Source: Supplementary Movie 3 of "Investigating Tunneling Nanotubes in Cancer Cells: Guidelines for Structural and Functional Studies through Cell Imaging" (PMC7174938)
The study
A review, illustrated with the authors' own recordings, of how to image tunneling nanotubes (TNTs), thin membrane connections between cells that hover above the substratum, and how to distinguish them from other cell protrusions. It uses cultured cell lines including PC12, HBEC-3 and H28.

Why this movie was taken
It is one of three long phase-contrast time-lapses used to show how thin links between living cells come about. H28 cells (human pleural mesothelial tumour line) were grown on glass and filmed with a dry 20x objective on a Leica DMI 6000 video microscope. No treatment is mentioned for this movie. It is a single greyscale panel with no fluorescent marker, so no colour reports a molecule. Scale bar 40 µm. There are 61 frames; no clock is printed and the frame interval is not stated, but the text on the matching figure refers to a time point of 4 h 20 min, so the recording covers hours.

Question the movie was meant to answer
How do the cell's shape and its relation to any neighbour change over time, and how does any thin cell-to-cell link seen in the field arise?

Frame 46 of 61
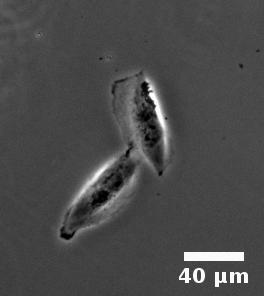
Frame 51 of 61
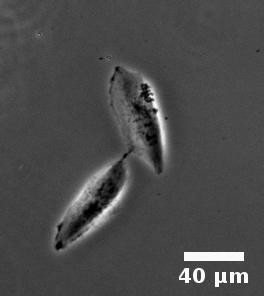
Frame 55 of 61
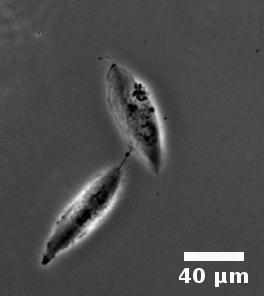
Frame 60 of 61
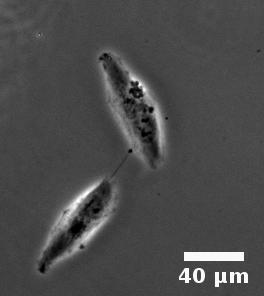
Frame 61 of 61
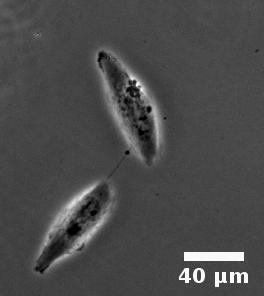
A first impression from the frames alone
The sister's edge stops being drawn out toward the knot, yet the thread does not recoil: possible one-sided severing that still looks like a link. Seen: at frames 49-55 the rear-side daughter's flank is drawn into a small corner that meets the strand. At frame 57 a short curved line still joins edge and knot. By frames 60-61 the edge is smooth and convex, and the knot stands at or slightly clear of its halo with no resolved short arm. The thread to the front-side daughter stays straight. Inference: the sister-side pull may have been lost while the knot is held by the glass, so the final nanotube-like thread might connect one cell to the substrate rather than two cells. Alternatively the arm is intact but too thin or hidden by the halo. The notes raise a hidden or cut arm but do not use the relaxation of the sister's edge as evidence. It matters for a movie meant to show cell-to-cell links.

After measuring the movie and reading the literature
Thread between sister cells may end one-sided
In one pair of newly divided tumour cells, the short stub joining a dark knot to one sister can be measured until two frames before the end, is uncertain in the next frame and is not seen in the last, so the thread may finally hang from one cell only, but a cut was not shown.

No test in this movie can decide whether the bridge is continuous: there is no membrane, tubulin or ESCRT marker, no dye and no cut. What follows concerns one bridge from one filmed division.

After division the two H28 daughters stay joined by a thread with a dark knot, which the authors call a midbody. The front daughter crawls away and its arm lengthens; the sister's arm is short. The first reader saw the sister's edge relax and proposed that this arm was cut, with the knot held by the glass.

The relaxation is real: knot-to-halo distance falls from 8.5-9.5 px in frames 54-56 to 3-4 px in 57-61. It is not good evidence of a cut, because the corner closes at 56-57 while a dark line from knot to sister is still there. In frames 54-59 (6 of 6) that line is darker than all 72 control positions along the same halo.

Frame 60 is uncertain. I first counted it as detected, but with the larger control 4-8% of positions are as dark, and the knot's empty sides score nearly the same. In frame 61 the score, -3.6, is weaker than the knot's empty sides; a line as dark as the long arm would have been recovered in the central directions, but a fainter or differently angled one would not. The first reader's description of frames 60-61 therefore stands as 'no resolved arm'.

Glass anchoring does not fit the frames before 61. Relative to debris the knot moved about 4 µm toward the sister between frames 50 and 60 while the front cell advanced 11 µm the other way. Something on the sister's side carried it; that this was an intact arm is inference, and the knot's steps do not match those of the sister's whole body. At 60->61 the knot steps 2.1 px back toward the front cell, which favours release, but its usual wandering is over 1 px.

I put severing between frames 59 and 61 at 40-45%, and an intact but unresolved arm at about 55%.

In Movie 2 one bead is left behind with a thread toward one departing cell, an unidentified analogue without a filmed division.

The paper already calls this link a division residue that could be misnamed a TNT at 4 h 20 min, apparently frame 61 (matched by eye). It does not discuss one-sided severing. The nearest opened paper, PMC6174351, describes asymmetric abscission, and PMC9730121 the tension that daughters exert. A one-sided ending would be an ordinary outcome of cytokinesis. What remains is a caution, unproven, that the look-alike thread may join only one cell.

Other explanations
(1) Sister-side severing between frames 59 and 61 (asymmetric abscission or mechanical break). For: arm lost from measurement, knot steps toward the front cell at 61. Against: one or two frames at the file's end; the knot moved 2.8 px toward the sister at 59->60; step size not clearly beyond its jitter; faint lines are missed. About 40-45%. 
(2) Severing already at 57, with the knot held by the glass. For: smooth edge, straight thread. Against: arm above null in 57-59 and knot moving relative to debris. About 3-5%. 
(3) Knot stuck to the sister's surface with the membrane already cut. For: knot abuts the halo rim from 57. Against: a linear stub in 57-59. Not separable by 20x phase contrast; overlaps with the others. 
(4) Edge change is only narrowing of the sister's lamella and a brighter halo. For: the cell becomes spindle-shaped over 50-61. Likely contributes to the edge change, which is why edge shape is a poor test of severing.

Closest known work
PMC7174938 (source, opened in passages): same movie, already read as a division residue with midbody; does not say which side is attached. 
PMC6174351 (opened in passages), nearest: asymmetric abscission severs one side of the midbody and the other daughter inherits it. Same kind of event; here the cut is not demonstrated. 
PMC9730121 (opened in passages): review of bridge tension; daughters pull, one side is cut first, the other usually follows. 
PMC5823655 (opened in passages): migration traction ruptures a bridge lacking midbody proteins in fibroblasts after suspension; different condition. 
PMC8196063 (abstract only): close-ended tubes identified as cytokinetic bridges. 
Left as new: only the possibility that the paper's TNT look-alike frame shows a one-ended thread, which is unproven.

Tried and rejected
Withdrawn: that the arm is detected in frame 60. It passed a 14-position null but not a 72-position null or the knot's own empty sides. Null positions overlap, so the fractions are descriptive, not p-values. First debris tracker latched onto the cell, so drift was redone with two stable particles agreeing within about 0.4 px; a third box was contaminated and dropped. One script crashed. Sister whole-body correlation is coarse and its steps do not follow the knot's (e.g. -0.7 against -2.8 px at 59->60), so co-movement with the sister's body is not shown. Background gradient in frame 61 (0.94) lies within 0.82-0.97, so it is not simply blurred.

